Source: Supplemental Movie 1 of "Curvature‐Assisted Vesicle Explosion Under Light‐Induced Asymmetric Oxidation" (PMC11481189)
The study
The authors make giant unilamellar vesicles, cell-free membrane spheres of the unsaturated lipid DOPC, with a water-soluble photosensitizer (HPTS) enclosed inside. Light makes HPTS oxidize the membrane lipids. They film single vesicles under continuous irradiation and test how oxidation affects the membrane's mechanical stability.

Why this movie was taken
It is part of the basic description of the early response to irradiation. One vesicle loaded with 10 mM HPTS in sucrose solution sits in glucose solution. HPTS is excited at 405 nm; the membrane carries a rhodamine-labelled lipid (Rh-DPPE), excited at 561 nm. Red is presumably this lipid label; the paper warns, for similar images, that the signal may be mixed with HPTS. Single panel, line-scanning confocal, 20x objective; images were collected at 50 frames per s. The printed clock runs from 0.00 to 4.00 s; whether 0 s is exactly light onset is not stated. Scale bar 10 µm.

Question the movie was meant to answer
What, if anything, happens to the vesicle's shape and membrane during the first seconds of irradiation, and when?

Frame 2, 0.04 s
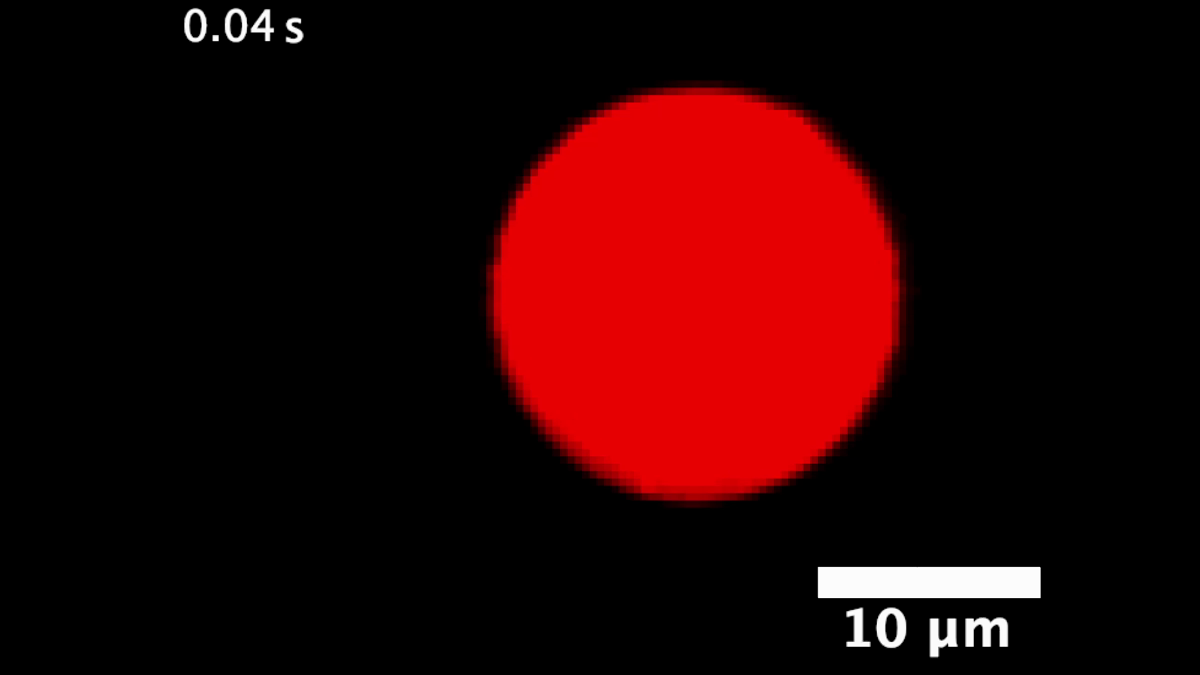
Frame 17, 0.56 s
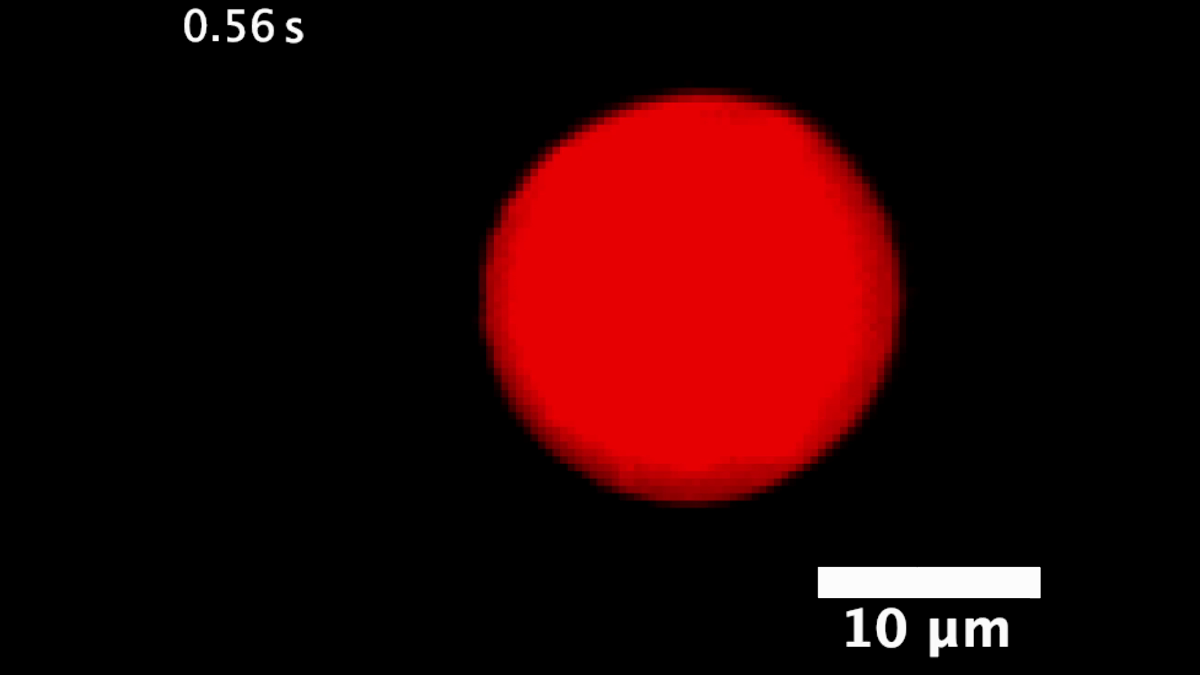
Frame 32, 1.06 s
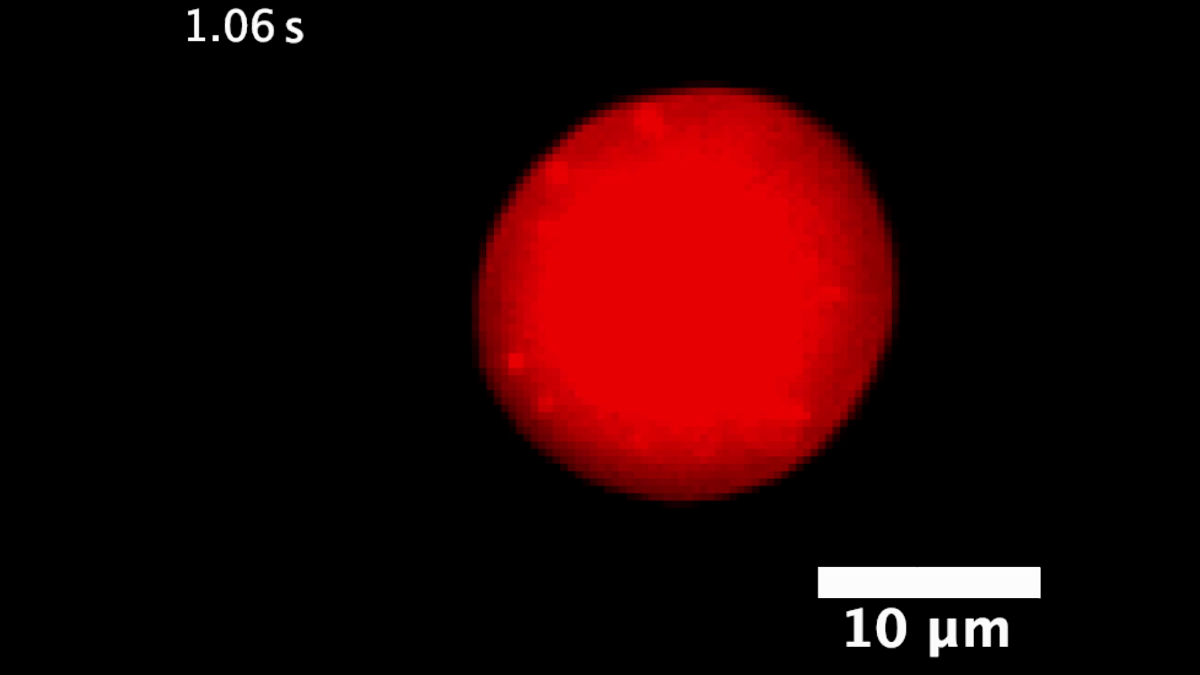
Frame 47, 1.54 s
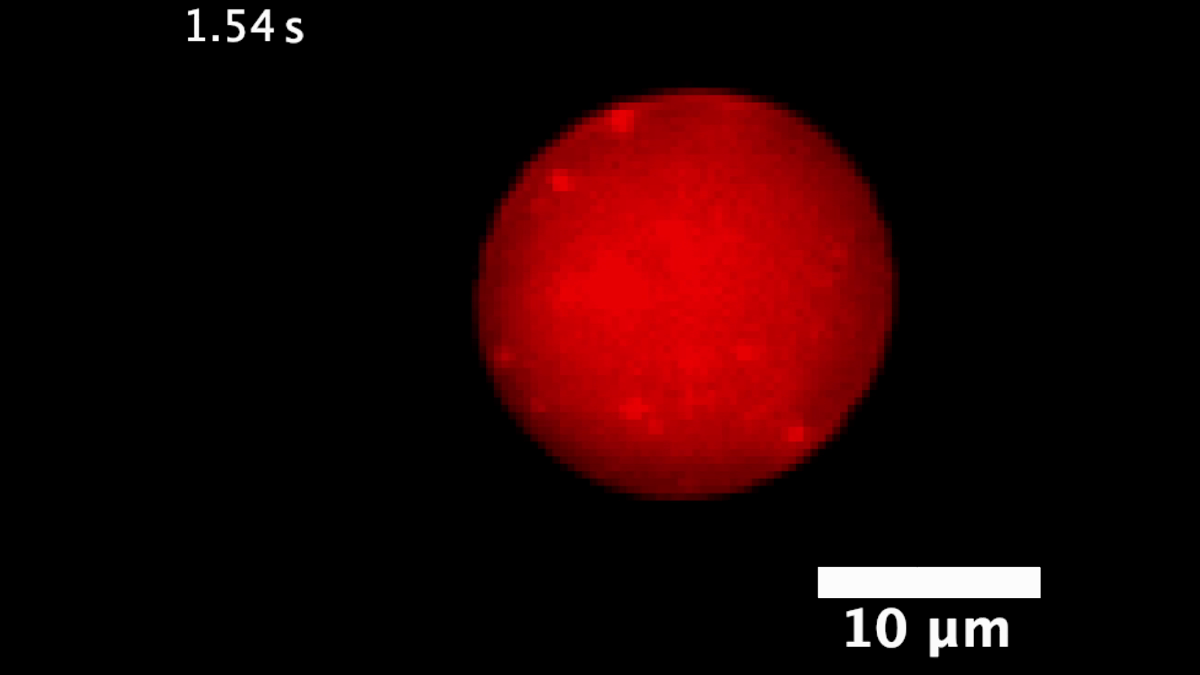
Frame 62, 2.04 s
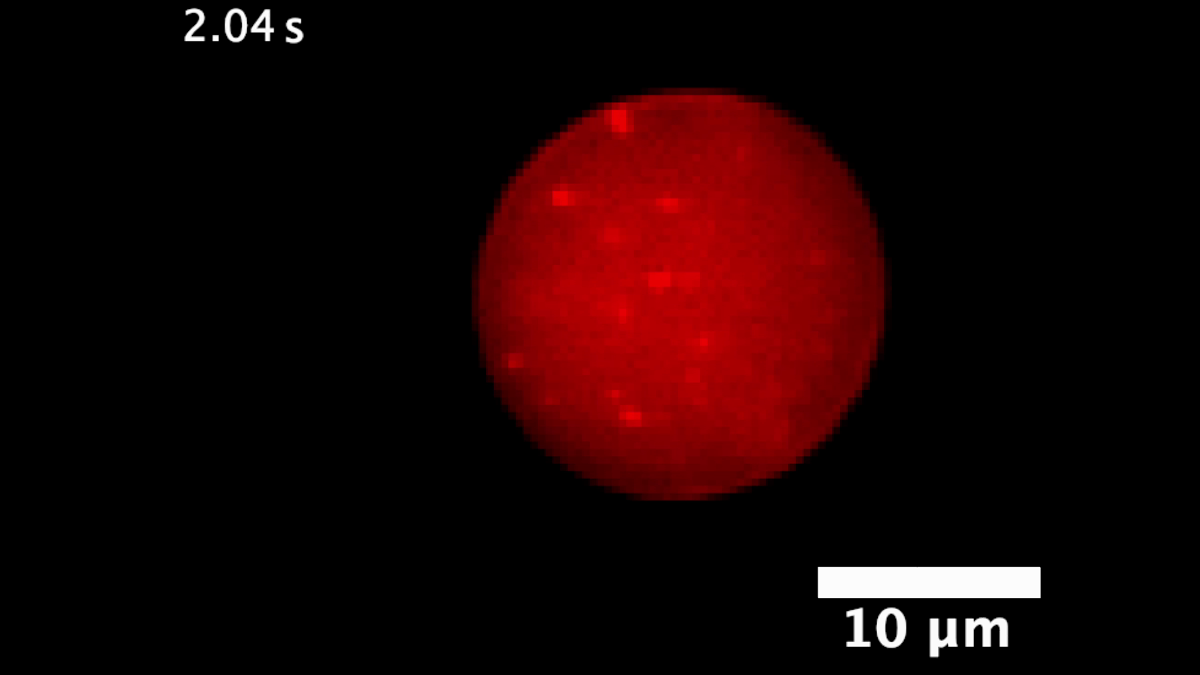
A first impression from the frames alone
The vesicle shifts sideways during the oval phase, then stops once it is round. Seen: the vesicle centre moves by roughly 0.8 µm between 0.04 and about 2.0 s, then stays nearly fixed to 4.00 s. The leading edge advances mostly in the first second, and the trailing edge retracts mainly after about 1.3 s, so stretching and rounding are accompanied by net displacement. The notes do not mention this. Inference: free diffusion of a sphere this size would typically give only a few tenths of a micrometre in two seconds, so adhesion to the floor, asymmetric relaxation, light-driven flow or stage drift may contribute. If flow or partial adhesion moved the vesicle, it might also have caused the oval mechanically, without oxidation.

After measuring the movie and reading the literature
Vesicle drifts sideways; link to oval unsupported
The lit vesicle does slide about 0.8 µm sideways in four seconds, but two of two other filmed vesicles slid about as far without an oval of that size, so this is probably ordinary drift of a loose vesicle; its cause was not tested.

The vesicle really moves. Its fitted centre shifts 0.6-0.7 µm toward image left by 2.0 s and about 0.8 µm by 4.0 s. Blooming and fading do not explain this: the unsaturated first frame and dim last frame give the same shift. The reader's edge order is right too: left edge first, right edge after about 1.3 s.

What causes the shift cannot be tested here. There is no reference object, and no movie without dye or light.

The proposed tie to the oval is not supported, though not wholly excluded. Drift runs at about 0.5 µm/s before appreciable elongation, nearly pauses when the oval peaks (aspect about 1.08), and lies about 30 degrees off its axis. Simulated drift plus diffusion shows the pause could be chance (P 0.03-0.17). Against my reading, the slowdown after 2 s is suggestive (P 0.006-0.07), and the speed is more uneven than that null allows. It does not stop outright.

Two of two other vesicles shift 0.8 and 1.2 µm in the same 4 s, and neither shows an oval of this size. An artificial oval put into their frames is recovered at 0.037 and 0.026, against 0.004 and 0.011 in the real frames. Movie S2 may therefore hold a weak excursion. Comparable drift does not require an oval as large as this one.

Near-wall diffusion looks too slow, about 1 in 1,000, though free-solution mobility would permit it. Floor sliding, bath flow or stage drift are natural candidates for sucrose-filled vesicles with no tethering mentioned. In Movie S2 vesicle and shed tubule move oppositely, so stage drift alone fails there. Counting against generic drift, the still panels of Fig. S5 show a dye-free vesicle and one with dye on both sides staying near their starting positions; panels may be re-centred, one vesicle each. A dye-and-light-driven motion stays possible at about 0.1.

The text passages read do not discuss displacement, but Fig. S3 contains it: the reference circle is unmoved at 1.04 s and sits about 0.7 µm left at 2.00 s, matching my track. The 1.04 s mismatch labelled deformation thus includes about 0.4 µm of translation, larger than the 0.24-0.30 µm oval amplitude. The oval survives removing it.

Micrometre drift of free vesicles is documented (PMC4853705). Conclusion: real movement, probably ordinary, mainly a caution when reading Fig. S3.

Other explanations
Overlapping drivers; probabilities are rough judgements.

1. Bath flow or sliding on a tilted floor, about 0.45. For: S2 vesicle moves left about 2.4 µm at 20-25 s while its shed tubule moves right about 1 µm, and later debris has varied velocities. Against: tether and pore jets confuse that; Fig. S5 vesicles move little.

2. Stage drift, about 0.15. For: simple. Against: opposite motions in S2, uneven speed. Not testable here.

3. Motion driven by light and dye, about 0.15. For: 3 of 3 dye-loaded filmed vesicles move under light; Fig. S5 vesicles move less. Against: Fig. S5 panels may be re-centred; n = 1 each.

4. Asymmetric adhesion or relaxation giving both oval and shift, about 0.12. For: edge order, suggestive slowdown on rounding. Against: drift precedes the oval; 2 of 2 others drift with no oval of this size.

5. Flow or adhesion causing the oval mechanically, about 0.05. Against: same 2 of 2.

6. Pure Brownian motion, about 0.05. Needs nearly free-solution mobility.

7. Edge artefact, under 0.03. Against: rules agree; frame 1 to 121 shift.

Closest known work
PMC4853705 (opened; nearest): free vesicles show micrometre lateral displacement over seconds to minutes, more with convective flow; agarose stops it. Same: untethered sucrose-filled vesicles in glucose. Differs: no photosensitizer, no link to deformation tested. Left as new: only that the shift is folded into the Fig. S3 comparison.

PMC6096984 (opened): a photoswitch makes fluctuating vesicles prolate under light; passages searched do not describe displacement.

PMC7644619 (listing only): laser-heated convection moves beads and cells; added absorber.

PMC5056439 (listing only): phototactic synthetic particles, not vesicles.

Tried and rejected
Threshold or fading artefact: rejected. Background reference: none usable; my mask caught only vesicle rim. Positive speed-elongation coupling: correlation is negative, but the pause is not firmly significant. Earlier estimate of 1.6 sigma for the slowdown: replaced by simulation, which makes it somewhat stronger. S2 debris as drift reference: limited by tether and jets. Frames 122-126 repeat the 4.00 s clock and were excluded.

